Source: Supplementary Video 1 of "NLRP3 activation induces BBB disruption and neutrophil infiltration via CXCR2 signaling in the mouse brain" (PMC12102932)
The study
The authors use mice with a constitutively active NLRP3 mutant in neutrophils, LPS injection and a CXCR2 blocker to ask how neutrophil NLRP3 and chemokine signalling relate to neutrophil entry and vessel permeability in the brain.

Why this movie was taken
It is the control condition (control mouse injected with PBS) for the permeability imaging. Blood vessels of the cerebral cortex are filmed in a living mouse by two-photon microscopy through a cranial window after intravenous 10 kDa Texas Red-dextran, a fluorescent tracer put into the blood. Left: original red signal. Right: the same field in a rainbow intensity scale (blue appears to be low, red high). Methods give 1 µm optical sections and 40 µm depth. The printed clock runs from 00:00:00 to 00:29:00, about 1 min per frame (30 frames). Scale bar 50 µm.

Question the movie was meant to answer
How is the dextran signal distributed inside and outside the vessels, and does that change over the recording?

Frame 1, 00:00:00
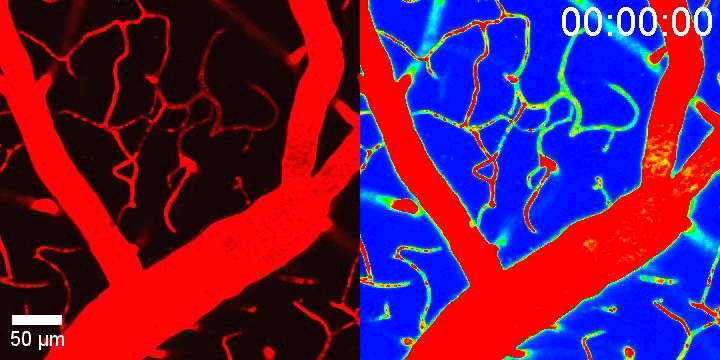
The blood-brain barrier is holding the plasma tracer inside the cortical vessels at the start: Texas Red-dextran fills the vessel lumens, while the tissue between them sits near the bottom of the intensity scale. A trunk roughly 70-80 µm wide receives or gives off large branches, probably a surface vein with its tributaries, though flow direction is not visible. Around it lies a mesh of capillaries only a few micrometres across. Many capillaries look beaded, probably because red blood cells exclude dextran and interrupt the plasma column.

From other work, brain endothelial cells seal their borders with tight junctions and carry little cargo across in vesicles, supported by pericytes and astrocyte endfeet. A 10 kDa dextran is small enough to escape if this barrier loosens, and neutrophil-driven inflammation could loosen it. This recording, probably the PBS control, asks how much escapes without that challenge.

The faint broad streaks and thin rims beside vessels are more likely out-of-focus lumen than leaked dextran. One time point cannot give a leak rate; sustained retention would keep the tissue dim, whereas leakage would spread signal outward from vessel walls. The large lumens are largely saturated, so they may hide changes in plasma dextran.

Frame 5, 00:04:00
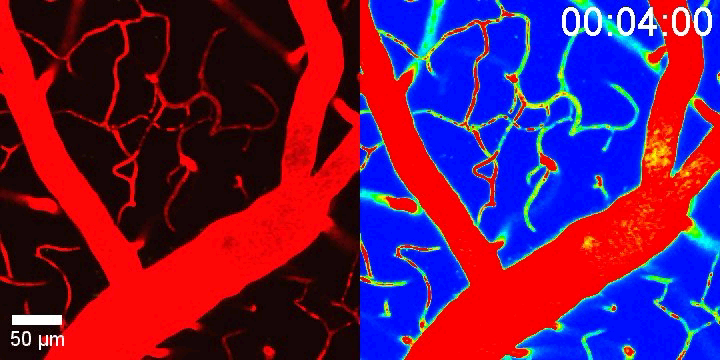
Cells that exclude dextran, probably leukocytes, hold on to the wall of the left-hand vessel while the barrier keeps the plasma tracer in. A notch about 7-8 µm across stays beside a joining capillary from 0 to 3 min and is gone at 4 min. A second notch shifts from the root of an upper tributary onto the vessel wall between 1 and 3 min, at roughly 7 µm/min toward the trunk, then also disappears. A third dents the upper wall at 2-3 min. Red cells in flow would not linger for minutes, but without a cell label the identity remains a guess. In other mouse cortex work, leukocytes crawl along vein walls over minutes, with or against the flow (PMC9128835).

No halo accompanies these notches: the tissue stays at the bottom of the scale.

Several capillaries also change. A linking segment beside the trunk appears by 1 min, while its neighbours and the capillary below the bulb-shaped junction dim. Diffuse tributaries strengthen along their vessel-like courses, so a slight depth shift probably contributes. The trunk's fine mottling differs each minute, as expected of passing red cells, around one darker patch that stays in place.

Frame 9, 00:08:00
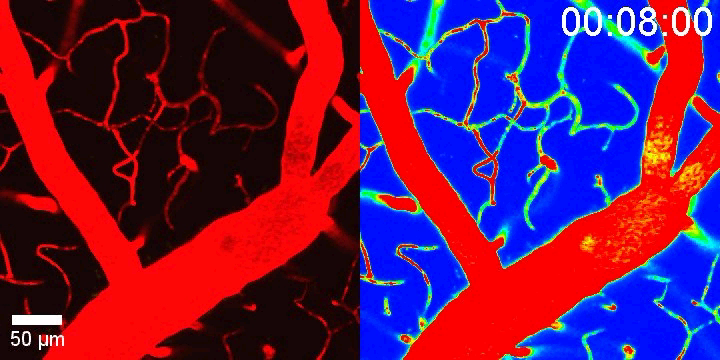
The barrier is still retaining the dextran at eight minutes: tissue between vessels stays at the bottom of the scale, and the rims beside the walls do not widen. Vessel calibre also looks steady, and the left-hand vessel's wall stays smooth, without new dextran-excluding notches.

The capillaries vary independently. The one below the bulb-shaped junction brightens at 5 min and falls back by 7 min, and a segment on the far side of the trunk switches from beaded to nearly continuous and back. Probably the ratio of plasma to red cells fluctuates in each capillary, as is known from other cortical imaging. A slow depth shift runs beneath this: the tributary meeting the left-hand vessel from its outer side fills in steadily further from its mouth, while no vessel elsewhere shows an abrupt change.

The mottling becomes more distinct in the trunk and in the branch at its outer edge, so more of those lumens fall below saturation. Slow tracer clearance could contribute, but no matching gain appears in the tissue. The dark patch stays in place, still unexplained.

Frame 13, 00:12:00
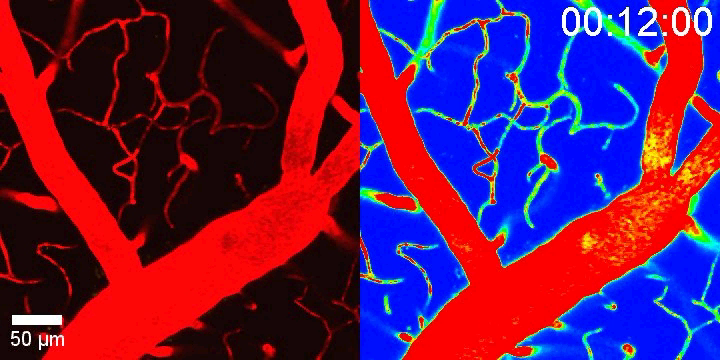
The barrier still retains the dextran at twelve minutes: the tissue between vessels stays at the bottom of the scale, even next to the large trunk, and no halo grows from any wall. At the angle where the outer branch meets the trunk, a small dent that excludes dextran begins to form at 11-12 min. It could be a leukocyte settling on the wall, but one minute or two cannot decide this.

Red cells probably keep being shared unevenly among the capillaries. The capillary below the bulb-shaped junction brightens again at 10 min and fades by 12 min, repeating its earlier swing, while a side branch of the mesh near the left-hand large vessel fills most continuously at 11 min. These peaks fall at different minutes, which favours local plasma surges over a field-wide change in tracer or focus. One frame per minute cannot resolve the flow itself.

In the trunk and its outer branch the mottling extends further, and by 12 min a few specks appear in the left-hand large vessel, previously uniform. Slow tracer clearance could cause this, and so could the continuing depth drift that keeps strengthening the diffuse upper tributaries. Bleaching is less likely, because flow should renew the plasma.

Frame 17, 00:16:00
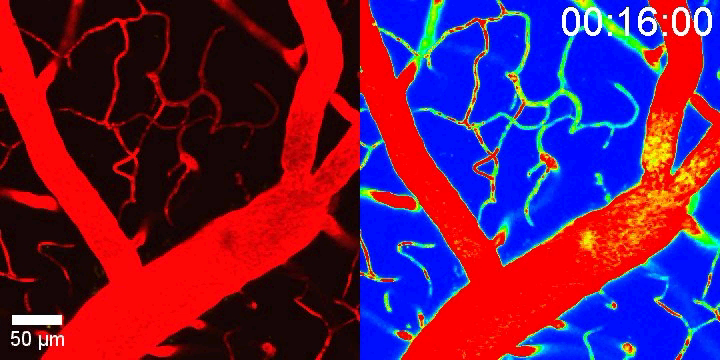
The barrier still keeps the dextran in the blood at sixteen minutes, even while cells probably cling to the vessel walls: the tissue stays at the bottom of the scale and no signal spreads from a wall. The dent at the angle between outer branch and trunk has become a distinct notch from 13 min and persists at 16 min. That is too long for a passing red cell and fits an adherent leukocyte, though nothing labels it. A smaller notch sits near the upper end of the left-hand vessel at 15 and 16 min.

More large-vessel plasma drops below saturation. Mottling now runs through the confluence of trunk and outer branch, and specks increase in the left-hand vessel. The upper part of the outer branch stays saturated, so local depth or shading probably decides which lumen crosses the threshold first.

Capillaries keep receiving uneven shares of plasma and red cells. A curved link in the mesh fills almost continuously at 14 min and is faint by 16 min, when the hairpin capillary beyond the left-hand vessel also dims. The capillary below the bulb-shaped junction becomes more beaded from 14 min, probably because red cells again break up its plasma column.

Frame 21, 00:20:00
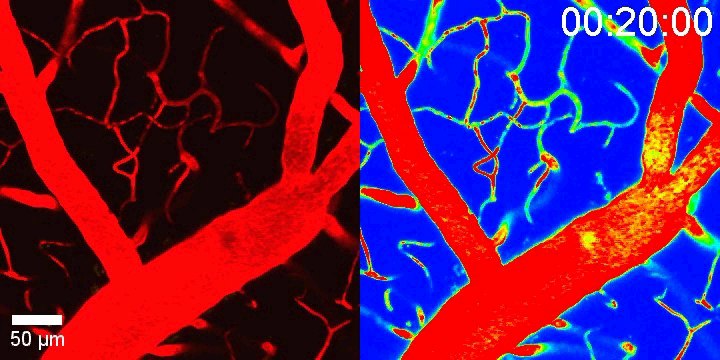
The barrier still keeps the dextran in the blood at twenty minutes: the tissue stays at the bottom of the scale, and no halo builds beside the walls. Even where the probable adherent leukocyte dents the confluence, none appears; its notch is clear to 18 min and shrinks at 19-20 min, as if the cell were leaving the wall or the imaged plane.

Red cells still divide capillary plasma unevenly. Below the bulb-shaped junction, the capillary is dim at 17 min, holds coarse, separated plasma segments at 18 min, becomes a nearly continuous bright column at 19 min and dims again at 20 min. The distant hairpin does not follow it at 20 min, which favours local redistribution for these swings.

A slower, one-way change runs beneath them. The hairpin remains faint after 16 min, while diffuse tributaries strengthen and the short side branch of the left-hand vessel comes into view, with a dim core and brighter rim. Red cells keeping to midstream beside a plasma-rich margin could produce that profile. The imaged plane is therefore probably drifting. Specks run further up the left-hand vessel and along the trunk; drift or slow tracer clearance could explain them.

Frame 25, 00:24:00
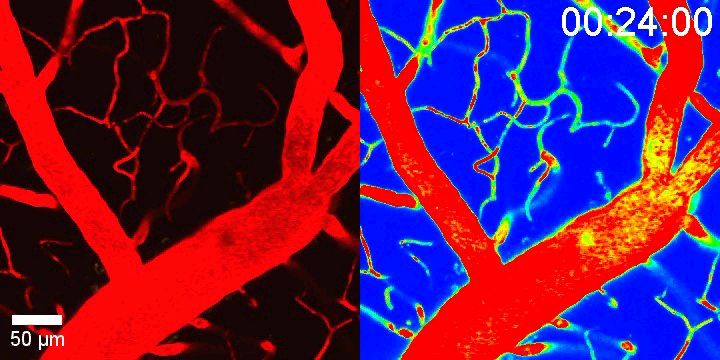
The barrier still confines the dextran to the blood at twenty-four minutes: the tissue between the vessels stays at the bottom of the scale, and no halo spreads from a wall. Another dextran-excluding notch, probably a leukocyte, dents the upper wall of the left-hand vessel at 21 min, lies about 6 µm nearer the trunk at 22 min and is gone at 23 min. The notch at the confluence has gone by 22 min.

Cell-sized rings and specks beside the large vessels become clearer, most at the angle between the left-hand vessel and the trunk. Their tint differs from dextran, so autofluorescent perivascular macrophages are one possibility, and the drifting plane may simply be revealing them.

Plasma in the left-hand vessel falls below saturation along its middle portion from 21 min, with only small changes until 24 min. Drift or slow tracer clearance could cause this.

Red cells probably keep shifting the plasma share between neighbouring capillaries. By 24 min, the link beside the left-hand vessel fills more continuously, while the limb below the small triangular loop becomes thinner and broken. The loop itself stays bright. Such opposite changes so close together favour local redistribution, although tissue tilt could contribute.

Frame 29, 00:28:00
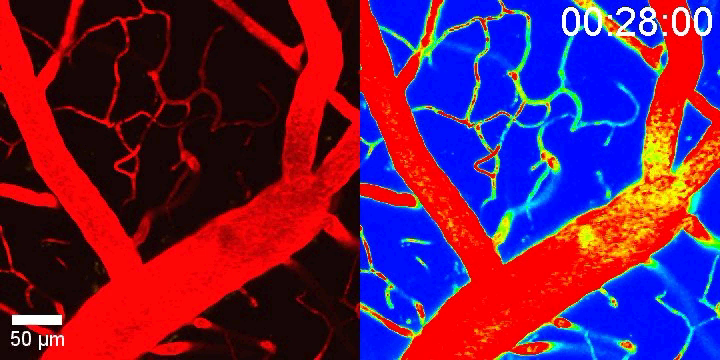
The barrier still holds the dextran in the blood at twenty-eight minutes, nearly the whole recording: the tissue stays at the bottom of the scale and no halo widens from a wall. That fits a PBS control, but a leak below this display's threshold, or one balanced by removal, cannot be excluded.

Large-vessel plasma remains slightly below its starting signal. Specks now reach the upper part of the left-hand vessel, while the trunk's mottling mostly fluctuates. Its fine grain changes each minute, as expected of passing red cells, around the same dark patch, which has become deeper and broader since the start.

The capillary below the bulb-shaped junction, the bulb itself and the forked capillary across the trunk all fade together at 28 min. At the same time the diffuse streak beside the first strengthens and joins the short side branch of the left-hand vessel, and the upper tributaries become sharper and brighter. Vessels losing and gaining focus together at distant sites point to a depth shift rather than altered flow. The streak's tubular course makes it more likely a vessel entering the plane than leaked dextran. The mesh link beside the left-hand vessel stays well filled at 27-28 min, so its plasma supply varies separately.

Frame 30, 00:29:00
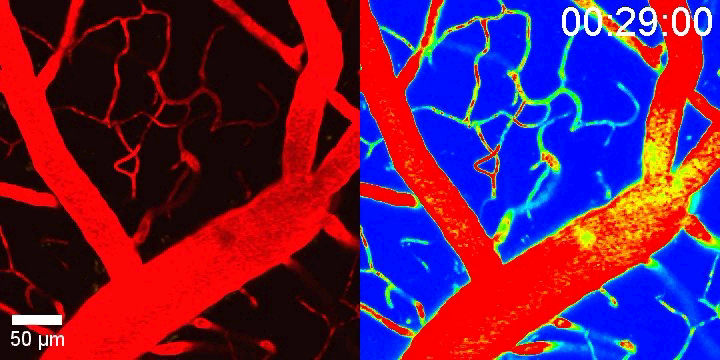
The barrier ends the recording as it began, with the dextran held in the blood: at twenty-nine minutes the tissue is still at the bottom of the scale and no halo has built up along a wall. Across the movie, the dextran signal changes inside the vessels but does not visibly accumulate outside them. This fits the PBS control, within the limits of a display that hides very small leaks.

In the last minute, the capillary mesh beside the left-hand vessel again changes its plasma filling. The side branch becomes fainter and more broken, while a curved link further along the mesh fills strongly and the triangular loop brightens slightly. Meanwhile, the diffuse streak and the capillary below the bulb-shaped junction barely change. Local redistribution of red cells and plasma is therefore the likelier cause of this last swing.

Large-vessel mottling only fluctuates. The dark patch remains, deeper and wider than at the start, but is still unexplained.

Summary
The cortical vessel wall keeps plasma dextran in the blood for all 29 minutes. Endothelial tight junctions and sparse vesicle transport are known to create this barrier, although the movie shows only its effect. Dextran fills a trunk about 72 µm wide, its branches and a capillary mesh, while the tissue between them stays at the bottom of the scale, without a spreading halo.

Cell-sized notches that exclude dextran appear on the large-vessel walls at 0-3, 15-16 and 21-22 min, and one stays at the confluence from about 11 to 20 min. They are probably adherent or crawling leukocytes. The two that can be followed move toward the trunk, at about 6-7 µm/min. No leak accompanies them.

Inside the vessels, mottling extends through the trunk and outer branch by 16 min and far up the left-hand vessel by 24-29 min. Diffuse tributaries sharpen steadily while the hairpin and other capillaries fade, so the optical plane probably drifted. Drift complicates the mottling but does not exclude tracer clearance: saturated plasma also declines in three of the paper's other four recordings. Plasma levels of small dextran depend on renal clearance (PMC4812297).

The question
Dextran is concentrated inside the vessels, and I see no progressive accumulation outside them. Mean tissue signal is nearly flat here, about 23 units at the start and end. The same measure rises in the paper's other four recordings: from about 30 to 46, 20 to 27, 27 to 50 and 27 to 34. Their display settings differ, so only the trends compare. The late streak near the bulb-shaped junction (24-29 min) follows a tubular course into a side branch, so it is more likely a vessel entering the plane than leakage, though this is not certain.

The movie answers partly: clearly against large leakage, but not against small leakage. Large lumens are saturated, depth drifts, and the display clips weak signal to a floor. The result fits a PBS control, but cannot by itself identify the group or show effects of NLRP3 or CXCR2.

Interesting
The wall notches suggest that leukocytes touch and leave these vessels without visible leakage. Elsewhere, labelled leukocytes crawl in mouse cortical veins with or against flow (PMC9128835). Confidence is high that dextran is excluded there for minutes, moderate that leukocytes do it. A CD45 or Ly6G label would test this.

A dark patch stays in the trunk from 0 to 29 min, deepening and widening from about 12 to 18 µm while the grain around it changes. Shading by an overlying structure or an adherent cell cluster could explain it. Its growth may only reflect plasma falling below saturation. A depth stack with cell labels would distinguish these.

Neighbouring capillaries change plasma filling at different minutes, as in the mesh beside the left-hand vessel at 11, 14 and 28-29 min. This could reflect uneven red-cell partitioning or pericyte control. Confidence is moderate because depth drift contributes. Fast line scans, with labelled red cells and pericytes, would test it.

Cell-sized rings and specks beside the large vessels become clearer from about 6 min and most by 24-29 min. They could be autofluorescent material or perivascular macrophages that took up dextran; drift may simply have revealed them. Confidence is low, and their tint differs from the dextran signal. Pre-injection imaging, spectral separation and a CD206 label would test this.

